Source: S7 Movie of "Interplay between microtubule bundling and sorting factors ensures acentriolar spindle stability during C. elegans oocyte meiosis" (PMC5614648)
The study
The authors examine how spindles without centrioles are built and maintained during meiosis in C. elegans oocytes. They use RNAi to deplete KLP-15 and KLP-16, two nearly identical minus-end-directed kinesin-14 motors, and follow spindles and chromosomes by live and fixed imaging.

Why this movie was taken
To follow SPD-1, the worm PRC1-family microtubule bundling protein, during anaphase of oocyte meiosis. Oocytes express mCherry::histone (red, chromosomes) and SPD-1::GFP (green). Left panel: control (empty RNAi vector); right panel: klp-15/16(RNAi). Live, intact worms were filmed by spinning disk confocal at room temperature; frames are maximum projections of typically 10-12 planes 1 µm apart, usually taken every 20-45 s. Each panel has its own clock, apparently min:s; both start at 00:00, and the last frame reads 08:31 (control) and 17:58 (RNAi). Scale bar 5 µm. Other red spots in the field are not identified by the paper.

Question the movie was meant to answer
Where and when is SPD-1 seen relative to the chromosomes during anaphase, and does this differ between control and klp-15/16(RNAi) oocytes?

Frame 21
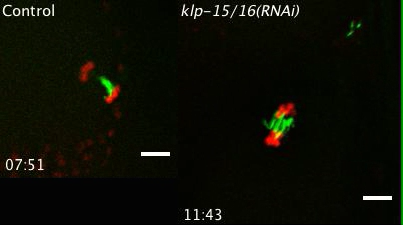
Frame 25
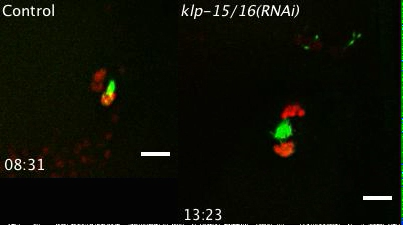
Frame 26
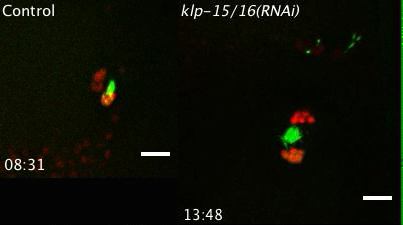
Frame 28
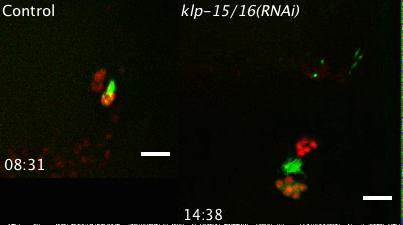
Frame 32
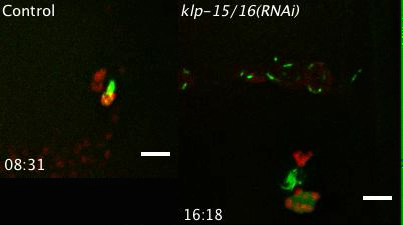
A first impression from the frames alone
A diffuse SPD-1 signal appears around only one of the two separated chromosome sets, in both oocytes. Seen: a dim SPD-1 signal overlies one histone set while its sister set stays free of it. In control it extends past the end of the midzone bundle. After RNAi a dark gap separates it from the midzone. Two sets in one cytoplasm would be expected to behave alike, so something local must differ, such as membrane, cortex, depth or fate (polar body versus retained set). Inference: it could be a membrane-bounded space that concentrates SPD-1, fine microtubules, chromatin binding, or one set lying in a different plane. The favoured side relative to the oocyte edge differs between the two oocytes, so a simple 'retained set' rule is not established, and the control spindle may have turned or tilted.

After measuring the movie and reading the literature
SPD-1 haze around the apparently retained chromosome set
In the one filmed worm egg lacking two motor proteins, the microtubule-bundling protein SPD-1 filled a sharply edged zone around one separated chromosome set, probably the one kept in the egg, for a few minutes and then faded, while in the one control egg the apparent match was mostly the end of the central microtubule bundle lying over the discarded set.

First, what is missing. There is one RNAi oocyte and one control with SPD-1, no second SPD-1 movie, no single planes and no ER, nuclear-pore or tubulin marker in the same cell. Cause and meiotic division are therefore untested.

An egg discards one chromosome set at each meiotic division and keeps the other. In 1 of 1 klp-15/16(RNAi) oocyte, SPD-1, a microtubule bundler, gathers around only one set. From frame 24 a haze covers the lower set, climbs to about 50 grey levels over background by frame 31, and falls to 25 by frame 36. The comparably red sister stays near 6-9, which rules out bleed-through. At the peak the gaps between chromosomes are as bright as the chromosomes, so the haze fills a space; earlier, and in the last frame, it follows chromatin more closely. Midzone SPD-1 halves while the haze rises, but is flat from frame 32 to 36 while total haze nearly halves, so the fall is not simple bleaching. Somatic spots dim in frames 28-32, so a focus shift probably distorts the peak height.

The control does not establish the same thing. Three distinct frames exist. As the mask around the bright bundle widens, the excess over the sister disappears in two of three frames and persists in one. The simplest account is the end of the bent bundle lying over the set. Fig 4D's cortex lines place that set outside the egg; after RNAi the hazy set lies across the line from the midzone, the egg side by my reading. So the two oocytes should not be pooled.

What space could it be? Tubulin-sized proteins return to the retained chromosome region at metaphase II, inside ER sheets (PMC11222656), and the S6 control shows tubulin in such a body on the inner set. Bivalent-sized starting chromosomes that stay discrete favour the passage from meiosis I to II. Against this, SPD-1 is not enriched before anaphase, the haze begins in late anaphase when those reporters are dispersed, and S6 RNAi shows no tubulin body. A new pronucleus importing SPD-1 is a close rival; fast loss and discrete chromosomes argue against it.

The paper shows the haze in one Fig 4D still and does not mention it in the passages read; Figs 3, 5, 6, 7 and S3 add nothing so late. What is left as new is modest: SPD-1, in one RNAi oocyte, briefly marking what is probably the retained set. SPD-1::GFP with a nuclear-pore or ER marker through both divisions would decide.

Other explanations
1) Nascent maternal pronucleus importing SPD-1 after anaphase II, about 35%. For: filling, smooth edge, one set, dimming histone, start in late anaphase. Against: loss within about 2 min, still discrete chromosomes, bivalent-like start. Test needed: nuclear-pore or lamin marker; cannot be run here. 2) Chromatin binding only, about 10%. For: positive correlation in f22-27 and f36. Against: bright gaps in f29-32, dark sister. 3) Midzone microtubules over or under the set, about 7% for RNAi; needs single planes, not available. For the control it leads (about 80%), since the excess shrinks with wider masking in 3 of 3 frames and vanishes in 2 of 3; an SPD-1 pool in the polar body is the other option (about 15%), supported by f22. 4) Bleed-through, display or focus, about 3%: focus may shape the peak, but not the sister's darkness. 5) One rule for both oocytes: not supported; 1 control and 1 RNAi oocyte point to opposite sets.

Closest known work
Nearest: PMC11222656 (opened passages): GFP::TBA-2(T349E) and a GFP multimer concentrate in the C. elegans spindle volume at metaphase I, disperse at anaphase I, return at metaphase II within ER sheets; pore and lamina markers return only at the pronucleus. Same: bounded accumulation around retained chromosomes. Left as new: SPD-1, absent before anaphase, present for minutes afterwards, then fading. PMC10668030 (opened): maternal nucleus after anaphase II imports GFP:NLS; differs by protein and duration. PMC10775986 (opened): SPD-1 on anaphase spindles, no one-sided haze in passages read. PMC8225387 and PMC10634869: opened, nothing like it in passages read. From memory, not verified: PRC1/SPD-1 nuclear in interphase; if so, rival 1 would be ordinary.

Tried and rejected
Bleed-through (sister set); simple bleaching of the late fall (midzone total flat f32-36; it did halve earlier); repeated frames (RNAi all differ, control f24-36 held); SPD-1 pool before anaphase (absent f1-3; f4 gaps unusable); control as the same phenomenon (excess mostly vanishes with wider masking). My earlier claim that the midzone holds throughout was too strong and is withdrawn. S1 and S2 give no SPD-1 test. One guessed paper id was unrelated.

